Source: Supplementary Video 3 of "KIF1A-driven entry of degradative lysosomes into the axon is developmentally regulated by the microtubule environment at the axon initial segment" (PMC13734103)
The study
The authors deplete, overexpress or mutate KIF1A in cultured rat hippocampal neurons and image lysosomal vesicles in dendrites and axons, before and after the axon initial segment (AIS) forms.

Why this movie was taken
It compares vesicles near the start of the axon at two ages, without KIF1A overexpression or depletion. Neurons from embryonic rats were transfected with LAMP1-mNG one day before imaging and stained with SiR-Lys. Top panel: proximal axon at 3 days in vitro (DIV3). Bottom panel: AIS at DIV7. Green is LAMP1-mNG, a membrane marker of lysosomal vesicles in general. Magenta is SiR-Lys, a live probe for active cathepsin D, a lysosomal protease; overlap looks white. Any arrowheads are the authors' marks on anterograde (away from the cell body) vesicles: white for both labels, green for LAMP1-mNG only. Live spinning-disk imaging, 200 frames, about 0.15 s apart; printed clock 0.00 to 29.85 s. No scale bar is visible in the first and last frames; which end of each panel faces the cell body is not stated.

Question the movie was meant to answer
How do LAMP1-mNG and SiR-Lys vesicles move, and how much do they move together, in this part of the axon at the two ages?

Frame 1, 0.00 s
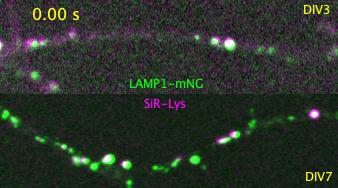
Lysosomal vesicles share a narrow microtubule road at the start of these axons. Axonal microtubules mostly point their plus ends away from the cell body, so in general kinesins such as KIF1A carry vesicles outward and dynein carries them back. LAMP1 marks a broad family, from young carriers and late endosomes to mature lysosomes, while SiR-Lys reports active cathepsin D, so carrying both suggests a degradative vesicle. Between DIV3 and DIV7 these neurons assemble the AIS, whose ankyrin-G and actin-rich scaffold is known to filter some cargo. The comparison asks whether vesicle traffic and the pairing of the two markers differ across that transition, with KIF1A levels left unaltered.

At this instant the DIV3 axon holds a few scattered vesicles: some large ones carry both markers, several small, faint ones show LAMP1 with little detectable SiR-Lys, and long stretches are nearly empty. The DIV7 axon holds more vesicles along its length, again a mix of double-positive and LAMP1-dominant ones, with one strongly SiR-Lys-rich. Different transfection levels and display scaling could contribute to that contrast. In several vesicles the two signals sit slightly apart, perhaps from movement between exposures, touching neighbours or real subdomains. One frame cannot reveal direction or speed.

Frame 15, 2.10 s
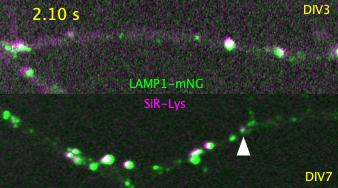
Motor-driven vesicles are now moving both ways along the DIV7 AIS, past others that stay put. The arrowheaded vesicle, carrying both LAMP1 and SiR-Lys, runs anterograde with LAMP1-dominant signal close behind. It passes a stationary LAMP1 vesicle, then two larger double-positive vesicles travelling more slowly the opposite way, so active cathepsin D does not dictate direction. A kinesin, possibly KIF1A, probably pulls the outward vesicle and dynein the returning pair. The SiR-Lys-rich vesicle also leaves outward, while several large vesicles remain in place, perhaps tethered or with opposing motors balanced. The AIS therefore still admits cathepsin D-active vesicles.

In the DIV3 axon, one double-positive vesicle overtakes a larger stationary one and keeps going. At the other end of the stretch, SiR-Lys-bright vesicles run the opposite way and meet a LAMP1-dominant one head-on. Which side faces the cell body is unmarked so far.

SiR-Lys sits ahead of LAMP1 in the inward DIV7 movers but not in the arrowheaded outward one, and parked vesicles show a shift of the same sense, so a fixed offset between the channels probably explains much of it; sequential exposure may add to it.

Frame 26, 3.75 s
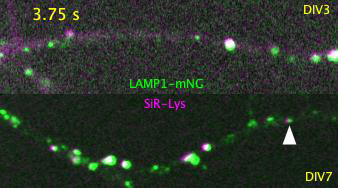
Lysosomal vesicles at both ages now sort themselves by movement rather than by marker alone. Along the DIV7 AIS, the arrowheaded double-positive vesicle keeps going anterograde, fast at first, then nearly stalls. The LAMP1-dominant vesicle behind it slips past a stationary one and closes the gap, so it is a separate carrier with its own motors. The slowing could reflect motor detachment, an obstacle or dynein pulling back. Meanwhile a SiR-Lys-bright vesicle leaves a stationary cluster retrograde, and the two larger returning vesicles keep creeping.

In the DIV3 axon, vesicles that had met head-on part again: the SiR-Lys-bright ones exit one way while LAMP1-dominant vesicles, at least one of which had come in from that side, set off the other way. In the neighbouring neurite a SiR-Lys-positive vesicle likewise leaves behind the LAMP1-dominant one it had overlapped. Momentary overlap can therefore mean passing vesicles; joint travel is stronger evidence of one compartment. At the far end, the double-positive that had overtaken its neighbour nearly stalls in front of a large double-positive entering from that edge.

The arrowheaded vesicle's SiR-Lys trails once it slows, as a fixed channel offset would produce.

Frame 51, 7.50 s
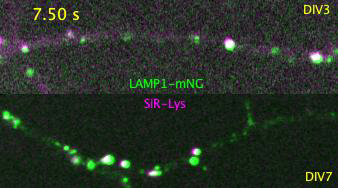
Lysosomal vesicles are pausing, restarting and slipping past one another without lasting attachment. Along the DIV7 AIS, the arrowheaded double-positive vesicle resumes anterograde travel after its near-stall, so it had only paused, and runs out of the imaged stretch at about 5.6 s; the LAMP1-dominant vesicle behind it follows about a second later. Retrograde, the SiR-Lys-bright vesicle runs quickly to LAMP1 vesicles nearer the cell body. A large double-positive vesicle draws away from a round LAMP1-rich one that stays put, and the second creeps into the vacated spot. Both briefly step back, which fits dynein working against an attached kinesin, though slack or detachment could do the same.

In the DIV3 axon, small LAMP1-dominant vesicles run one after another past a stationary SiR-Lys-rich one, while a brighter LAMP1 vesicle that had set off the same way appears to turn back. At the far end, the large double-positive moves slowly the other way and meets the double-positive that had overtaken its neighbour earlier; they overlap for about a second and come out on opposite sides, so two cathepsin D-active vesicles passed without fusing. The runners are probably kinesin-driven, but the cell-body side remains unmarked. A double-positive vesicle also enters in the runners' direction, so the marker again does not fix direction.

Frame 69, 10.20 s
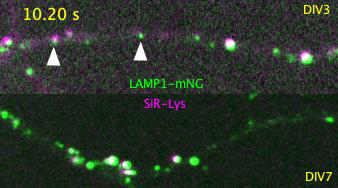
The DIV3 axon now has a known direction: the authors' anterograde marks confirm that the runners seen earlier were heading away from the cell body, so the large double-positive vesicle creeping the other way is retrograde. The first marked vesicle starts slowly, then travels steadily outward. It is scored as double-positive although its SiR-Lys is barely above background, so some carriers I called LAMP1-dominant may hold a little active cathepsin D. The double-positive that had just entered from the cell-body end stops and turns back toward it, so entry does not commit a vesicle to the axon. A second marked, SiR-Lys-rich vesicle then leaves that end faster, while an unmarked LAMP1-dominant one runs outward past a stationary neighbour. Kinesins, possibly including KIF1A, probably drive these outward runs.

Along the DIV7 AIS, both large double-positive vesicles continue retrograde, probably on dynein. The trailing one squeezes past the round LAMP1-rich vesicle, slows and slips slightly back; the leading one comes alongside a stationary double-positive vesicle but remains distinct, so contact here is not fusion. A LAMP1-dominant vesicle appears at the distal end, its direction not yet readable.

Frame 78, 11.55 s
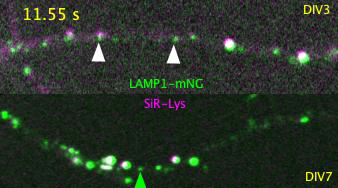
Kinesin-type outward transport carries several lysosomal vesicles along the DIV3 axon, each at its own pace. The SiR-Lys-rich marked vesicle overlaps a stationary SiR-Lys-rich one, then pulls free and speeds up, so the meeting was passing rather than fusion. It gains on both a faint LAMP1-dominant runner and the weaker marked vesicle, which moves steadily outward. Motor number or type, or drag, could set these differences. Another SiR-Lys-bright vesicle leaves toward the cell body, and the distant large double-positive keeps creeping retrograde, so cathepsin D-active vesicles go both ways.

Along the DIV7 AIS, the leading retrograde double-positive leaves the stationary vesicle it had drawn alongside and slides beneath a larger one, confirming it was not captured. The trailing one steps retrograde, then back, as if in a tug-of-war. A small LAMP1-only vesicle emerges near the spot just vacated and edges outward, marked anterograde, so detectable cathepsin D activity is not required for outward motion. The LAMP1-dominant vesicle that appeared distally proves retrograde.

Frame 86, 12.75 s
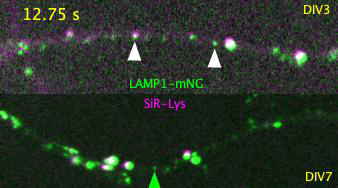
A retrograde vesicle has now switched to outward movement. Along the DIV7 AIS, the trailing double-positive, which had only stepped back and forth, lingers and then runs anterograde to the round LAMP1-rich vesicle it had squeezed past. Kinesin probably won the contest, though loss of dynein engagement would look similar. A small LAMP1 vesicle that had been parked between the two double-positives since the start sets off at about 11.7 s, slips under the reversing one and comes out ahead of it beside the round vesicle. Parking is therefore a state a vesicle can leave within a frame or two, perhaps by gaining an active kinesin or losing a tether. The marked LAMP1-only carrier pauses for about half a second, then resumes outward, while the distal LAMP1-dominant vesicle runs inward faster, and the leading double-positive stays beneath its larger neighbour.

In the DIV3 axon, the weakly SiR-Lys-positive marked vesicle merges optically with a nearly stationary LAMP1 vesicle, then emerges slightly to one side, probably on a neighbouring microtubule. Small LAMP1 runners likewise pass stationary vesicles. The SiR-Lys-rich marked vesicle advances steadily but no longer gains on the vesicles ahead, so its earlier lead in speed was temporary.

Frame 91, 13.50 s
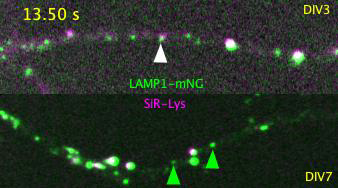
Kinesin-type transport is sending several lysosomal carriers outward while others return or stall beside them. Along the DIV7 AIS, the small LAMP1-only vesicle beside the stalled pair leaves anterograde, now marked as such, and gradually slows. The reversed double-positive climbs level with the round LAMP1-rich vesicle and then barely advances, so its reversal brought only a short run; crowding or weak kinesin engagement might limit it. The earlier LAMP1-only carrier picks up speed after its pause, and another LAMP1-dominant vesicle departs outward from the cell-body end. Traffic inward continues: the distal LAMP1-dominant vesicle approaches, and the leading double-positive slides out from beneath its larger neighbour, again without capture.

In the DIV3 axon, the weakly SiR-Lys-positive marked vesicle reaches a large stationary double-positive and is no longer resolvable; passing, docking and fusion remain possible. The SiR-Lys-rich marked vesicle runs on steadily. Ahead of it, a faint LAMP1 runner passes a LAMP1 vesicle drifting slightly retrograde and emerges to one side, probably on a neighbouring microtubule.

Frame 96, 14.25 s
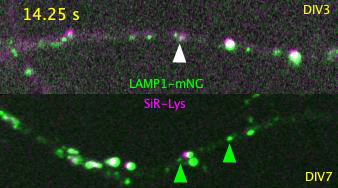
Vesicles moving in opposite directions are sharing the same stretch of axon, probably on separate microtubules or by stepping around each other. In the DIV3 axon, the SiR-Lys-rich marked vesicle meets the LAMP1 vesicle drifting retrograde; they overlap briefly and come out on opposite sides, so this was a crossing, not fusion. A small LAMP1-dominant vesicle leaves the outward side of the large stationary double-positive. It is probably the weakly SiR-Lys-positive marked vesicle lost there, which favours passing over docking or fusion.

Along the DIV7 AIS, the double-positive that had reversed outward turns retrograde again and slips back past the round LAMP1-rich vesicle. Its brief outward run suggests kinesin and dynein stay together on one vesicle, neither winning for long. The lead LAMP1-only carrier advances steadily while the retrograde LAMP1-dominant vesicle closes on it. The second marked one creeps up to the stalled pair. From the cell-body end, the LAMP1-dominant vesicle speeds up, then merges optically with the stationary cluster.

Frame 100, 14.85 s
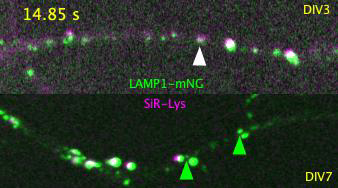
Opposed traffic along the DIV7 AIS now passes without exchange. As the lead LAMP1-only carrier and the retrograde LAMP1-dominant vesicle close, both slow, the carrier only briefly and the retrograde one almost to a halt, so crowding may hinder both. They now lie side by side, still distinct, with the carrier to one side, as if on neighbouring microtubules. The double-positive that turned back continues retrograde away from the round LAMP1-rich vesicle, probably on dynein. The second marked carrier, first almost stalled, slips outward past it into the gap, so its stall was temporary and perhaps caused by crowding.

In the DIV3 axon, the SiR-Lys-rich marked vesicle leaves the LAMP1 vesicle it crossed and speeds up slightly toward the large stationary double-positive. Beyond that one, the small runner carries on more slowly and shows a hint of SiR-Lys, strengthening its identification as the weakly positive vesicle. The distal double-positive creeps retrograde but elongates, its LAMP1-rich part lagging close to where a faint LAMP1 vesicle had been parked until the double-positive slid over it: either deformation, or one vesicle moving off another.

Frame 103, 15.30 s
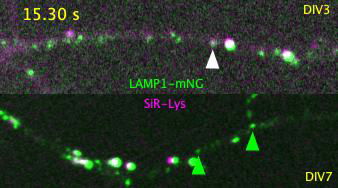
Outward LAMP1 carriers are working past obstacles rather than being held by them. Along the DIV7 AIS, the lead LAMP1-only carrier and the retrograde LAMP1-dominant vesicle separate completely and continue in opposite directions, the carrier back at its earlier pace, so their contact was neither docking nor fusion. The second marked carrier skirts the edge of the round LAMP1-rich vesicle and emerges beyond it, gaining speed while that vesicle stays put; kinesin probably carries it along a microtubule to one side. The twice-reversed double-positive continues inward, probably on dynein.

In the DIV3 axon, an unmarked LAMP1 runner catches the LAMP1 vesicle drifting retrograde, overlaps it and comes out ahead. Nearer the cell body, a LAMP1-dominant vesicle that had come up from the cell-body end passes the stationary SiR-Lys-rich one and moves on outward, again showing that adjacent signals can be separate compartments. The SiR-Lys-rich marked vesicle steadily approaches the large stationary double-positive, while the small runner beyond pauses briefly, then resumes. The distal double-positive's main LAMP1 body catches up with its SiR-Lys, but a small LAMP1 portion lags, leaving separation unresolved.

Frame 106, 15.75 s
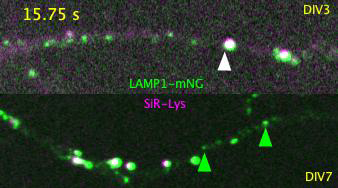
Kinesin-type outward runs continue at both ages, while separate vesicles keep being sorted out from what looked like single ones. In the DIV3 axon, the SiR-Lys-rich marked vesicle reaches the large stationary double-positive and can no longer be resolved; passing, docking and fusion are all open. Beyond it, the small runner closes on the LAMP1 vesicle beside the distal double-positive and blurs into it. That double-positive creeps retrograde while its lagging LAMP1 portion stays put and becomes distinct, favouring two vesicles parting over deformation.

Along the DIV7 AIS, both marked LAMP1-only carriers advance steadily, the second now clear of the round LAMP1-rich vesicle. The retrograde LAMP1-dominant vesicle nearly stalls although its path appears open, suggesting weakened dynein engagement or an unseen obstacle. The twice-reversed double-positive moves inward, then slows; its SiR-Lys lead over LAMP1 shrinks, as expected if sequential exposure causes much of that offset. Nearer the cell body, a small LAMP1 vesicle leaves the stationary cluster outward, perhaps the one lost there earlier, and merges optically with the next large double-positive.

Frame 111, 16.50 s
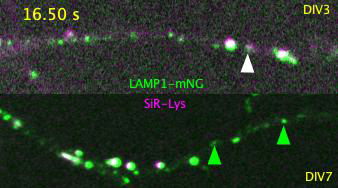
Carriers in both directions are slipping past large parked lysosomes, settling several ambiguous meetings. In the DIV3 axon, the SiR-Lys-rich marked vesicle emerges beyond the large stationary double-positive and keeps running, so it passed rather than staying docked or fusing. A LAMP1-dominant runner now nears that same vesicle, and another overtakes a stationary LAMP1 vesicle nearer the cell body, so parked lysosomes narrow this road without closing it.

Along the DIV7 AIS, both marked LAMP1-only carriers continue outward, the lead one slowing somewhat, while the LAMP1-dominant vesicle that had been retrograde stays stalled. The twice-reversed double-positive picks up speed inward, so its slowing was a pause, probably with dynein re-engaging. In the cluster nearer the cell body, the leading returning double-positive, which had slid out from beneath its larger neighbour and then across a LAMP1 vesicle, lies over the cluster's own double-positive and begins to draw out on its cell-body side. The overlap makes the pair look like one stretched vesicle; dynein is probably pulling the mover. A small LAMP1 vesicle appears outward of the next double-positives, possibly the one lost there earlier.

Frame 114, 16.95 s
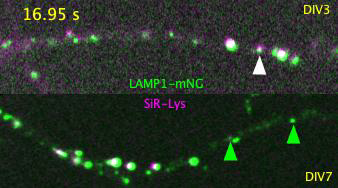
Parting vesicles now explain two ambiguous shapes. Along the DIV7 AIS, the streak near the cell body resolves: the cluster's double-positive stays, and the leading returning one leaves retrograde, probably on dynein, having passed one parked vesicle after another without capture. In the DIV3 axon, the lagging LAMP1 vesicle now stands clear of the distal double-positive, further supporting two vesicles over deformation. It lies where the faint LAMP1 vesicle was parked earlier but is two to three times brighter, so it may include something the double-positive left behind.

Outward traffic continues at both ages. The stalled DIV7 LAMP1-dominant vesicle steps slightly outward before the second marked carrier catches it and lies beside it, still distinct; opposed motors on that vesicle could explain the step. The lead carrier runs on. A small LAMP1 vesicle heads outward toward the twice-reversed double-positive, which continues inward, setting up another meeting. In the DIV3 axon, the SiR-Lys-rich marked vesicle slows as it nears the distal double-positive, perhaps from crowding or weaker kinesin engagement. Behind it, one LAMP1 runner merges optically with the large stationary lysosome, its outcome open, while another passes the stationary SiR-Lys-rich vesicle.

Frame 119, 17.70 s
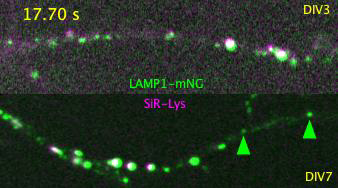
Kinesin-type carriers are clearing obstacles at both ages, while a stalled inward vesicle gets going again. Along the DIV7 AIS, the second marked LAMP1-only carrier slides past the stalled LAMP1-dominant vesicle, which at the same moment resumes retrograde travel, probably with dynein pulling effectively again. The carrier then slows while the lead one keeps an even pace, so their difference is in the vesicle or its immediate track rather than the whole axon. The small LAMP1 vesicle passes the twice-reversed double-positive and continues outward; that double-positive, nearly still during the encounter, then moves inward again.

In the DIV3 axon, the LAMP1 runner emerges beyond the large stationary lysosome, so it passed, and approaches the SiR-Lys-rich marked vesicle creeping against the distal double-positive. From the LAMP1 vesicle beyond that, a small one leaves outward, possibly the weakly SiR-Lys-positive runner lost there. Nearer the cell body, one LAMP1 spot separates into two, while a weakly SiR-Lys-positive vesicle runs outward into a stationary LAMP1 vesicle, its outcome open.

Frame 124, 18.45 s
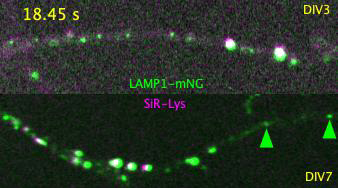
Vesicles that had overlapped are again separating by passage, while one marked carrier recovers its speed. In the DIV3 axon, the weakly SiR-Lys-positive vesicle emerges outward from the stationary LAMP1 vesicle, so it passed, and another runner clears the large stationary lysosome. Ahead, a small LAMP1 vesicle travels retrograde toward it from near the distal double-positive. The SiR-Lys-rich marked vesicle creeps into that double-positive and is no longer resolvable; passing, docking and fusion all remain possible.

Along the DIV7 AIS, the second marked carrier speeds up, so its slowing was temporary and probably reflected local drag or weaker kinesin engagement. The retrograde LAMP1-dominant vesicle slows again near the round LAMP1-rich one, while a small outward vesicle reaches that vesicle's other side. The twice-reversed double-positive lingers, then moves inward; its SiR-Lys lead widens with speed, again favouring sequential exposure. Nearer the cell body, a small SiR-Lys-positive vesicle leaves a cluster outward toward the returning double-positive, so cathepsin D-active vesicles still travel both ways.

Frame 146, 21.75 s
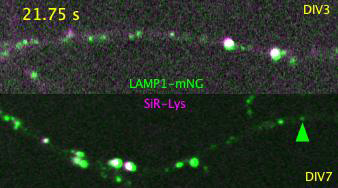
Kinesin-type runs are carrying several vesicles past the obstacles that had hidden them. In the DIV3 axon, the SiR-Lys-rich marked vesicle emerges beyond the distal double-positive and accelerates to the edge of the imaged stretch, so its creeping approach ended in passage, not lasting docking or fusion. A small LAMP1 runner probably follows, blurring into that double-positive and reappearing outward, while more LAMP1 vesicles enter from the cell-body end.

Along the DIV7 AIS, the lead carrier is gone from the imaged stretch, and the second nearly stalls, then resumes steadily. At the round LAMP1-rich vesicle, the retrograde LAMP1-dominant vesicle appears to pass inward while another runs outward fast, gaining on the marked carrier; their overlap leaves identities uncertain. Nearer the cell body, the small SiR-Lys-positive vesicle crosses the leading returning double-positive and continues outward.

The twice-reversed double-positive instead merges optically with the next, stationary double-positive. For about two and a half seconds they form one body, which sways a little along the axon beside a larger double-positive that stays distinct. Unlike the crossings elsewhere, no second vesicle comes out: tethering, a dynein pause or fusion remain possible.

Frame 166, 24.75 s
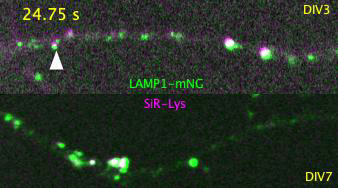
Both motor directions carry cathepsin D-active vesicles at each age, and crowding around parked lysosomes still does not close the road. Along the DIV7 AIS, a small SiR-Lys-rich vesicle runs outward into the cluster nearer the cell body, disappears within it for about half a second and emerges beyond, so it passed through. Soon after, a LAMP1-dominant vesicle with weaker SiR-Lys leaves that cluster retrograde. Farther out, the follower gains slightly on the marked LAMP1-only carrier before both leave the imaged stretch, while the LAMP1-dominant vesicle that passed the round one runs inward, probably on dynein, to the underside of the merged double-positive body. That body still shows no sign of coming apart and shifts inward against its larger neighbour; fusion, tethering and simple crowding remain open.

In the DIV3 axon, a newly marked double-positive vesicle enters and travels outward, overlapping a LAMP1 vesicle and leaving it behind. Its two signals stay together throughout, which supports one compartment. LAMP1 runners stream ahead, while the distal double-positive keeps creeping retrograde.

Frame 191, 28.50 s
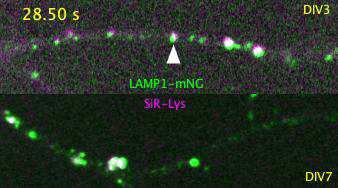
Outward transport keeps active cathepsin D and LAMP1 together on single carriers in the DIV3 axon. The marked double-positive vesicle starts slowly, speeds up as it passes the stationary SiR-Lys-rich one, then eases to a steady run with both signals together, strengthening the one-compartment reading. A weaker double-positive follows outward past the same vesicle. A kinesin, possibly KIF1A, probably drives both, while the distal double-positive creeps retrograde toward the large stationary lysosome.

Along the DIV7 AIS, the merged double-positive body springs outward as a unit, leaving a clear gap to its larger neighbour, then returns. The gap shows that this larger vesicle is separate; it does not part the two that merged, which have now moved as one for over eight seconds, as fused or tightly tethered vesicles would. The LAMP1-dominant vesicle slides beneath both bodies and continues retrograde, so the crowd let it through. It crosses the small SiR-Lys-rich vesicle, which slows as it arrives and merges optically there, outcome open. A larger LAMP1-rich vesicle leaves the cluster retrograde, probably on dynein, and slows, while a double-positive enters outward from the cell-body end and joins LAMP1 vesicles there.

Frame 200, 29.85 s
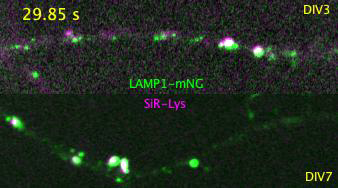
Outward transport in the DIV3 axon keeps active cathepsin D and LAMP1 on one carrier: the marked double-positive runs steadily until it meets the large stationary lysosome and can no longer be resolved, so passing, docking and fusion remain open. A weaker double-positive follows and catches a slow LAMP1 group, while a LAMP1 runner passes the distal double-positive, which has paused its retrograde creep. Kinesin probably drives these runs.

Along the DIV7 AIS, the larger LAMP1-rich vesicle resumes retrograde travel and overlaps a double-positive that edges outward. The merged double-positive body again draws apart from its larger neighbour but has not itself separated, so fusion or tight tethering of those two stays open. It now looks elongated, perhaps because the small SiR-Lys-rich vesicle is sliding past it.

Across the movie, both ages support two-way traffic of double-positive and LAMP1-dominant carriers, so the AIS does not block either type outright. One axon per age cannot establish an age difference or KIF1A's role.

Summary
In these axons, lysosomal vesicles share a narrow path, probably carried outward by kinesins and back by dynein. Both axons carry two-way traffic past parked vesicles. Along the DIV7 AIS, a marked double-positive vesicle (LAMP1 and SiR-Lys) ran outward early, stalled near 3.75 s, resumed and left the imaged stretch by about 5.6 s. Two marked LAMP1-only carriers followed. The lead one had been parked until about 11.7 s; the trailing one stalled beside a round LAMP1-rich vesicle, then passed it (13.50–15.30 s). A large double-positive vesicle reversed outward, then inward again (11.55–14.25 s), so direction is not fixed on one vesicle. It then joined a stationary double-positive near 19 s, and the two stayed one body to the end. Another returning double-positive passed parked vesicles one after another and left toward the cell body.

In the DIV3 axon, a SiR-Lys-rich marked vesicle passed a parked lysosome (15.75–16.50 s) and a retrograde double-positive (18.45–19 s). Two double-positives also crossed head-on (4.5–5.5 s), and one that entered from the cell-body end turned back (7.65–9.45 s). Another double-positive ran outward from about 24 s, reaching the parked lysosome by 29.85 s, outcome unresolved. Most meetings that could be followed ended in passing, none in demonstrable fusion; a few stayed unresolved, the joined DIV7 pair most persistently.

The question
Partly answered. At both ages, vesicles move outward, move inward, pause or stay parked. Some carry both markers together over long runs: DIV3 marked vesicles (11.55, 15.30, 24.75–28.50 s) and the first marked DIV7 vesicle (2.10–5.6 s). Others travel with LAMP1 and no detectable SiR-Lys, clearest in the marked DIV7 carriers (11.55–17.70 s). The markers therefore often, but not always, travel together, and the AIS blocks neither type outright. The marked examples differ between ages, but they are selected. How much co-movement occurs, and whether it changes with age, needs kymographs from many axons; weak SiR-Lys, display scaling and a fixed offset between the channels could bias scoring. The motor is not identified here: kinesin-1 as well as kinesin-3 motors such as KIF1A are known to move axonal lysosomes (PMC7478246).

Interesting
1. The distal DIV3 double-positive creeps retrograde from about 2.5 s until it pauses near the end, roughly tenfold slower than outward carriers. Size-related drag or opposed motors might explain this. The speed gap is clear for this vesicle, the cause a guess; a SiR-Lys-bright DIV7 vesicle returned quickly. Test by relating vesicle size to speed, with dynein or kinesin inhibited.

2. A large double-positive DIV3 lysosome and the round LAMP1-rich, SiR-Lys-poor DIV7 vesicle stay parked throughout, yet a small DIV7 LAMP1 vesicle parked for almost 12 s abruptly set off and became the lead carrier. Parking may therefore depend on tethers or motor state rather than cathepsin D activity; myosin-V can anchor vesicles on AIS actin patches when recruited to them (PMC5581344). Both behaviours are clear, the mechanism unknown. Test with longer imaging, actin or microtubule perturbation, and correlative electron microscopy.

3. The DIV7 double-positive reversed twice near that round vesicle, where a marked carrier also stalled. A local obstacle, microtubule ends or motor competition could explain this. The reversals are clear, but a shared cause is only suggestive, since DIV3 vesicles reverse too. Test by mapping pause sites against microtubules and the AIS scaffold.

4. The joined DIV7 double-positives sprang outward and back together (about 27 s) without parting. Fusion or a tight tether would both do this. Test with a content-mixing label or correlative electron microscopy.

